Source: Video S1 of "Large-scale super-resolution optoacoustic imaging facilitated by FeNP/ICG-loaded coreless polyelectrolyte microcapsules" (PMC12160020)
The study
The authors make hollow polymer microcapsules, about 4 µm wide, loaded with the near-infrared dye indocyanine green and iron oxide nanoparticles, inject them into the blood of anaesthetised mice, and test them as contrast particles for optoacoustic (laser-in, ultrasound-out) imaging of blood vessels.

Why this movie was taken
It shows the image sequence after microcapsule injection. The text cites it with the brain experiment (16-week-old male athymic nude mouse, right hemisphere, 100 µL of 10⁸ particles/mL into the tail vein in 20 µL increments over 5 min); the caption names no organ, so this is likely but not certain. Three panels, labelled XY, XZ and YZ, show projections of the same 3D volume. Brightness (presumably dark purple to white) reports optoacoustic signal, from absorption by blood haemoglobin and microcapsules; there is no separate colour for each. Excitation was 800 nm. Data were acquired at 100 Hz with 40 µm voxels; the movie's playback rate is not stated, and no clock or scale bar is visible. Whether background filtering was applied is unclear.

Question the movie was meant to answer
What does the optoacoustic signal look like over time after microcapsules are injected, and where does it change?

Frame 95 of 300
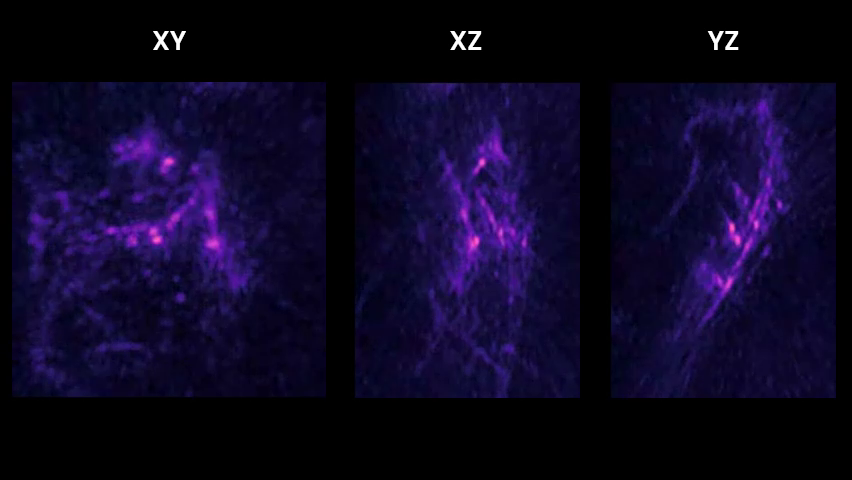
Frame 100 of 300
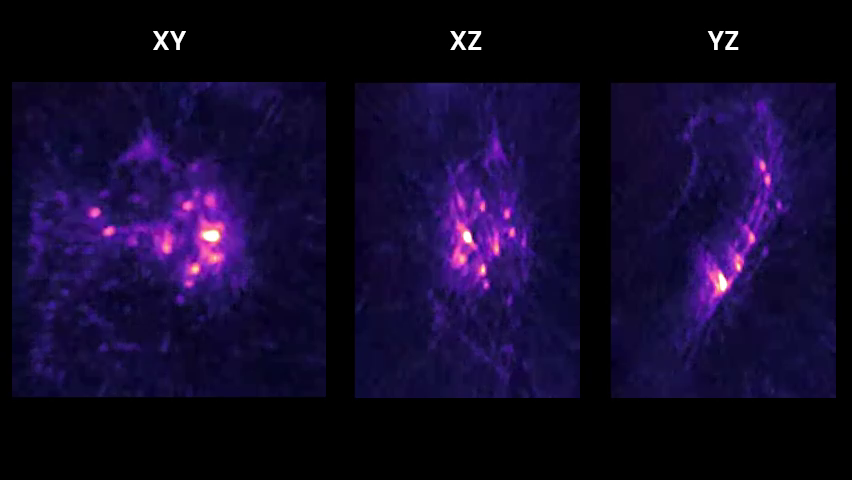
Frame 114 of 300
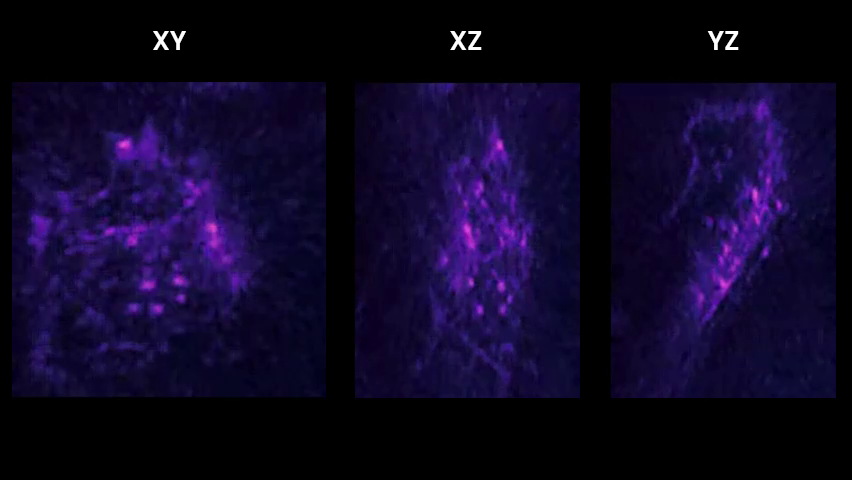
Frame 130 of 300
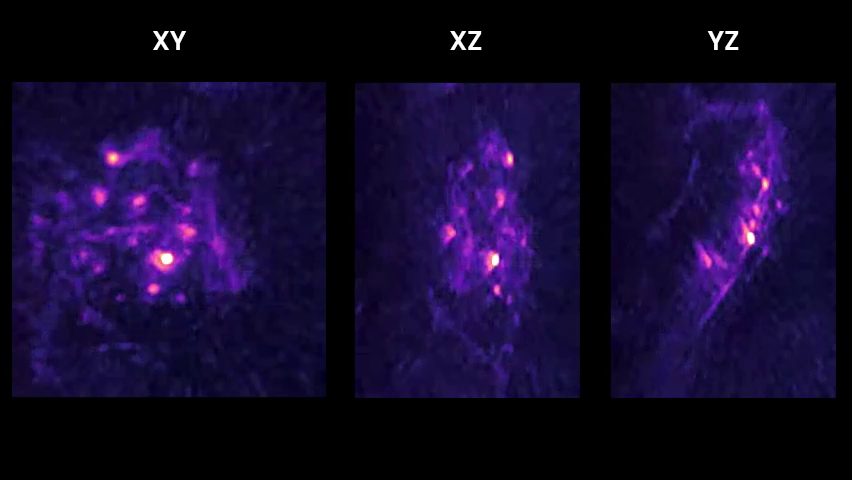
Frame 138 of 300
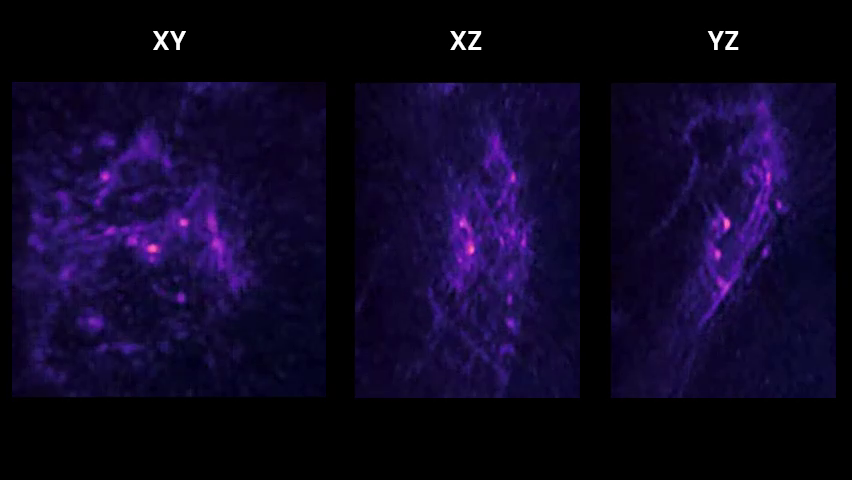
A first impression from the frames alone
One feeding vessel loses its steady blood signal while particles still run through it. Frames: the inner arm is a clear continuous line at frames 1, 18, 39 and 52 and still readable at 103 and 120. By 180–197 it is hardly outlined, and in quiet frames such as 214, 257 and 290 it is almost gone (about a quarter of early contrast in the notes). The short side branch, visible at frames 1, 39 and 43, seems to go with it. The limb, outer arm and peaked vessel stay outlined, and particles still travel the inner arm at 231, 282 and 298–300, so it is not blocked. Inference: the vessel may have narrowed, may hold fewer red cells, or may have tilted slightly and become less visible to a limited-view detector. The selective loss along the main particle route makes a vascular response to the particles or injection volume worth testing. If the frames are consecutive at 100 Hz, the fade takes only about 2 s, which would favour a mechanical, flow or imaging cause over slow dye loss.

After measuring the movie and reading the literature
Two brain artery branches dim as capsules arrive
In one clip from one mouse, as light-absorbing capsules reach the brain, the steady blood signal of two vessel branches carrying them (probably arteries) drops by about a third within seconds while capsules keep flowing, and most neighbouring structures with little capsule traffic fade much less.

No vehicle injection, diameter measurement or unfiltered volume is available, so the cause cannot be tested here. The fade itself is real, in one clip of one mouse, but involves more than one vessel and is shallower than it looks.

Inner-arm contrast falls to 0.33 of baseline in XY and 0.22 in XZ, its descending continuation to 0.10, and a second branch from the same bend, not noted by the reader, to 0.50. Because a maximum projection has a bright floor, this corresponds to only a 25-31% fall in ridge brightness.

The loss sits on capsule routes. Among unselected ridge tiles, 10 of 15 high-traffic tiles in XY lost over half their contrast, against 1 of 59 others; in XZ, 6 of 6 against 2 of 48. The rule is not universal: in YZ only 2 of 7 did (against 0 of 27), a busy YZ spur did not fade, and the upper outer arm kept 0.83. Overlapping vessels may explain these, but that is unproven. The claim is therefore limited to two branches.

Passing capsules do not create the fade: adding late transients to the early picture leaves contrast near 1, and capsule-free frames show the same decline, 26.3 to 7.0. Other structures shift 1 px or less. The arm is stable through frame 45 and fades from about frame 60, just after capsules arrive.

Capsules run outwards from a lateral bend where the paper places the middle cerebral artery, so these are probably arteries. First-pass dilution of red cells fits the timing (about 38%) but is strained: it needs most of the 100 µL in one push, and the fade deepens as capsule numbers halve. An undocumented filter or reconstruction effect tied to capsule paths is a serious rival (about 25%), since loss grows with traffic within busy XY tiles (rho -0.75) and the movie's processing is not stated. Slight narrowing would also suffice (about 22%), but no rise in transit speed is seen. Tilt is less likely; blockage is excluded.

The text passages and figures examined, including S2-S4, do not report it. The nearest study opened, PMC10275987, found no significant flow change after a droplet bolus; saline or colloid infusions narrowed rat pial arterioles 8-9%. Ten searches found no description of this dimming. What is new is a single observation with an open, possibly mundane cause.

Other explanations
1. Imaging or processing effect tied to capsule paths, about 25%. For: in 15 high-traffic XY tiles, more traffic goes with more loss (rho -0.75, tiles not independent); the movie's filtering is unstated and SVD filters are used elsewhere. Against: loss persists in capsule-free frames; transients do not produce it; traffic and loss are unrelated in YZ (rho -0.07, n=7). A filter spanning many frames is not excluded.
2. Arterial narrowing, about 22%. For: confined to two branches, progressive, no recovery; in an unresolved vessel 15-20% less diameter would give about 30% less signal (inference). Against: 1-2 s is fast, and fitted transit speed does not rise (26, 30, 22, 27, 22 px/frame, broad optima).
3. Tilt or slow tissue motion with limited-view detection, about 8%. Against: shifts of 1 px or less; branches of different orientation dim together. Slight tilt not excluded.
4. Blockage, about 1%: capsules cross the arm to the end.
5. Other (blood pressure fall, cell alignment, light shading), about 6%.

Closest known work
Nearest: PMC10275987 (targeted passages read). Same: 100 µL bolus of absorbing microdroplets tracked optoacoustically in mouse cerebral arteries. Differs: laser speckle, two-photon and camera data show no significant flow change; passages read report no arterial dimming. This argues against a flow drop, for another particle. Left as new: the selective fall in static signal of two capsule-carrying branches, seen once.
PMC5197988 (targeted passages read): saline or Hextend infusions narrowed 50-100 µm rat pial arterioles by about 8-9%. Same: fluid-related narrowing. Differs: 30-min infusions, smaller, no capsules.
PMC13087747 (targeted passage read): same approach; passage does not address it.
PMC6689475 (listing only): coronary OCT clears red cells with injected fluid; same principle, different vessel and dose.
PMC8725790 (listing only): microbubble-induced photoacoustic fluctuations, not a steady loss.
PMC11740951 (listing only): copper sulfide particles; listing describes enhancement.

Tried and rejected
- Passing capsules inflating or hiding contrast: rejected as sole cause.
- Rigid motion: 1 px or less (an earlier attempt, a check, failed with a code error).
- Global gain or colour scaling: lower-traffic tiles keep a median 0.79-0.82.
- Decline before capsules: none in frames 1-40.
- Blockage: capsules cross throughout.
- Speed as a test of narrowing: optima too broad; the trunk fit hit the search limit and is not used.
- 'One vessel': rejected, a second branch dims.
- 'Every capsule-carrying structure dims': rejected by the outer arm, YZ spur and 5 of 7 high-traffic YZ tiles, though YZ overlays several vessels.
- Frame spacing: with Fig. 3C's scale (about 22 µm/px, inference) 22-30 px/frame is about 50-65 mm/s at 100 Hz, so strong subsampling is implausible.

